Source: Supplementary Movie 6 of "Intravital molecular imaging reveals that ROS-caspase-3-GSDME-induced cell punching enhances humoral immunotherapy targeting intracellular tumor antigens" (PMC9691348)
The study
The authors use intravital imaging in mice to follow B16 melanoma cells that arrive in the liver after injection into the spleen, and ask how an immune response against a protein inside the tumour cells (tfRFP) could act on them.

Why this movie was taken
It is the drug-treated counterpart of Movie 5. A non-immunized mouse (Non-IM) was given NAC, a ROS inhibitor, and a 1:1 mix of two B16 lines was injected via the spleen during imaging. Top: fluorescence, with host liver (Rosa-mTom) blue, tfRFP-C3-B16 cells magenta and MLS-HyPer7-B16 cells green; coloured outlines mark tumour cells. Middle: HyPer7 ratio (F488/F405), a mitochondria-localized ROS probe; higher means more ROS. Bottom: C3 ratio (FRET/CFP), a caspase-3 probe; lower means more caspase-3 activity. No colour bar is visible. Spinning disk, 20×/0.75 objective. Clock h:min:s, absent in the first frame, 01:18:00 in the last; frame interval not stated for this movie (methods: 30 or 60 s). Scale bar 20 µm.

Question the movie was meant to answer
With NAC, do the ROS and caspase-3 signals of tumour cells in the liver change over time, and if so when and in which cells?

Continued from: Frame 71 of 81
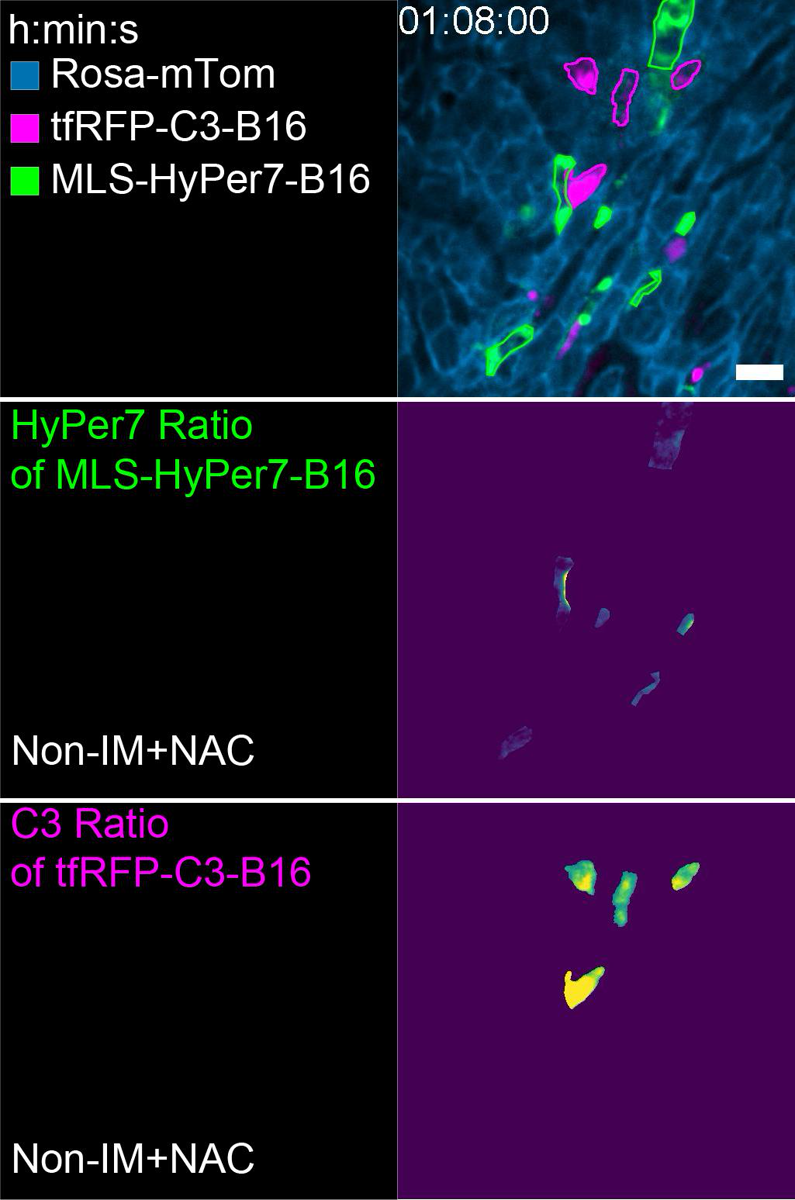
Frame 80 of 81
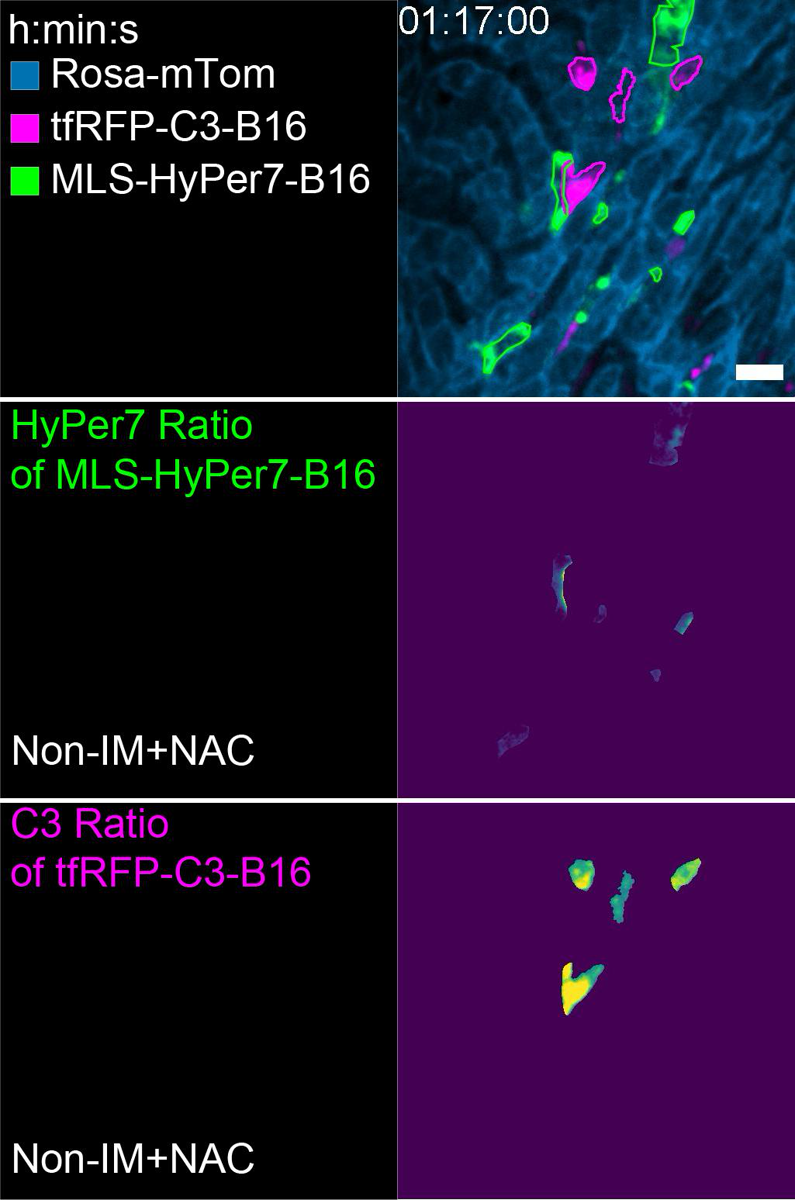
One elongated MLS-HyPer7 cell, lodged in a sinusoid beyond the tfRFP body, holds its shape until 76 minutes and is then reduced to a small spot at its upper end within a minute. Its mitochondrial ratio had risen mildly and already come down again, so oxidative death is poorly supported. Flow may have carried part of it off, but the nearby tfRFP body loses half or more of its signal in the same minute and the host membranes change abruptly, so the liver slipping in depth is at least as likely.

That slip also blurs the reading of the middle tfRFP-C3 cell. Its C3 ratio hovers at intermediate values until 76 minutes, then drops in the same minute to lower, nearly uniform values as its faint outline shrinks and turns ragged. The earlier, gradual fall cannot be put down to this slip, so cleavage remains possible, as does fading signal. The paired tfRFP-C3 cell stays high in its bulk, while its upper arm reads lower. The other two C3 cells remain mixed.

Mitochondrial ROS shows no general rise under NAC: the cell below the pair has returned to a low ratio, the paired cell's rim thins, and the small cell holds an intermediate ratio with a flickering edge spot.

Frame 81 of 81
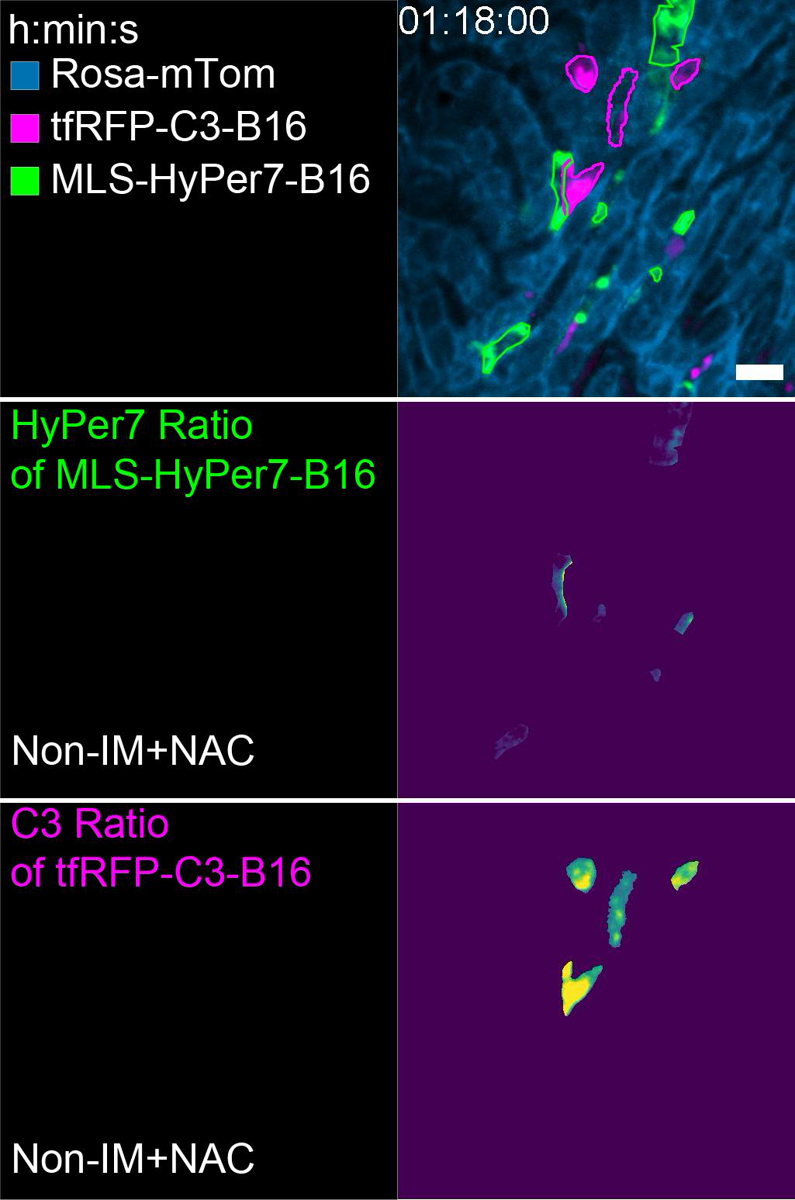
The middle tfRFP-C3 cell shows a longer profile again but no recovery of its C3 ratio. Its measured length grows by about ten micrometres in the last minute, probably because more of it has come back into the optical plane, and a few brighter spots reappear, yet most of the body stays at the same low ratio. Loss of profile alone therefore does not explain its fall. Partial caspase-3 cleavage and distorted ratios in a cell that has lost nearly all its tfRFP both remain open.

The other B16 cells stay lodged. The paired tfRFP-C3 cell keeps a high C3 ratio in its bulk, and the remaining two stay mixed, the farthest one well below where it began. Mitochondrial ROS is low apart from the paired HyPer7 cell's contact rim and an intermediate ratio in the small cell. A small tfRFP piece appears near the lowest outlined HyPer7 cell, probably a fragment caught from flow.

Over 78 minutes with NAC, this field shows no general, sustained ROS rise, two cells whose C3 ratio falls and does not return, and no unambiguous caspase-3 activation. Attributing that to NAC requires comparison with Movie 5.

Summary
B16 melanoma cells injected via the spleen reach the liver through the portal vein and wedge in its sinusoids. The streaks at clock zero are probably displaced host signal; both lines are present by 1 minute, and most outlined cells hold their places against host membranes to 78 minutes, as expected of mechanical arrest. The cells stay deformable. The paired tfRFP-C3 cell loses a tail by 3 minutes, the middle tfRFP-C3 cell lengthens from about 18 to 25 µm between 20 and 34 minutes, and mixed tumour material draws out a tail from about 39 minutes that reaches 29 µm, loses its tip and settles near 17 µm. Small tumour-derived bodies come and go throughout.

Mitochondrial ROS stays in the lower part of the scale in most MLS-HyPer7 cells. The elongated cell and the cell below the pair rise mildly and uniformly from about 35–40 to 50–55 minutes, then decline; one small cell has a one-sided hot spot from 23 minutes, and the paired cell a fluctuating contact rim. C3 ratio starts at the top of the scale in three of four tfRFP-C3 cells. The farthest cell declines to a low at 46 minutes and stays reduced; the cell beside the bright HyPer7 cell dips at 42 minutes and recovers by 52. The middle cell loses most of its tfRFP between 49 and 58 minutes, and its C3 ratio falls over about 56–64 minutes without recovering by 78. No cell shows clear apoptotic fragmentation.

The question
Partly answered. With NAC, no general, sustained ROS rise appears: HyPer7 ratio is low at 3 minutes (frame 6) and low in most cells at 78 (frame 81). Exceptions are the mild reversible rise in two cells (frames 42–71), the small cell's jump at 27 minutes (frame 30), which decayed over about five minutes and left it intermediate later, and the paired cell's rim (frames 16, 52, 81). In Movie 5, without NAC, all four measured HyPer7 cells rise, most of the way within about 20 minutes, and stay high.

C3 ratio does change. The farthest cell is reduced from about 46 minutes (frame 49) and the middle cell from about 56 (frames 59–81); the paired cell's bulk stays high. In Movie 5 all four tracked C3 cells fall below mid-scale by the end. The contrast fits NAC blunting ROS and perhaps caspase-3 activation, but it is one field per condition, without a colour bar to show that the scales match, with a saturated C3 ceiling here and different starting ratios. Fading signal leaves caspase-3 activation in the two falling cells unproven.

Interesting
1. The paired MLS-HyPer7 cell repeatedly shows its highest ratio where it touches a tfRFP-C3 cell, and the rim can vanish within a minute when the tissue slips. Contact could oxidize nearby mitochondria, but spill-over or mismatch fits better. An oxidation-insensitive HyPer7 mutant and unlabelled B16 neighbours would separate these.

2. Two untouched HyPer7 cells rise and fall together across their whole bodies, about 15 minutes up and 20 down. Arrest of B16 cells in liver vessels is reported to trigger peroxide and nitric oxide release from the vessel wall, which cells rich in glutathione resist better (PMC4011753), so a mild, buffered oxidation under NAC is a reasonable guess; a depth change at 37–39 minutes is the rival. Z-stacks and an untreated field imaged identically would test it.

3. The middle cell's tfRFP fades before most of its C3 fall, while its outline stays full length and its neighbours stay bright. Membrane leakage before or without apoptosis is plausible, and retreat from the plane less so. In the paper's Movie 4, without NAC, a lodged tfRFP cell likewise disappears beside bright neighbours. Volumetric imaging with a membrane-impermeant dye and a non-cleavable C3 probe would decide.

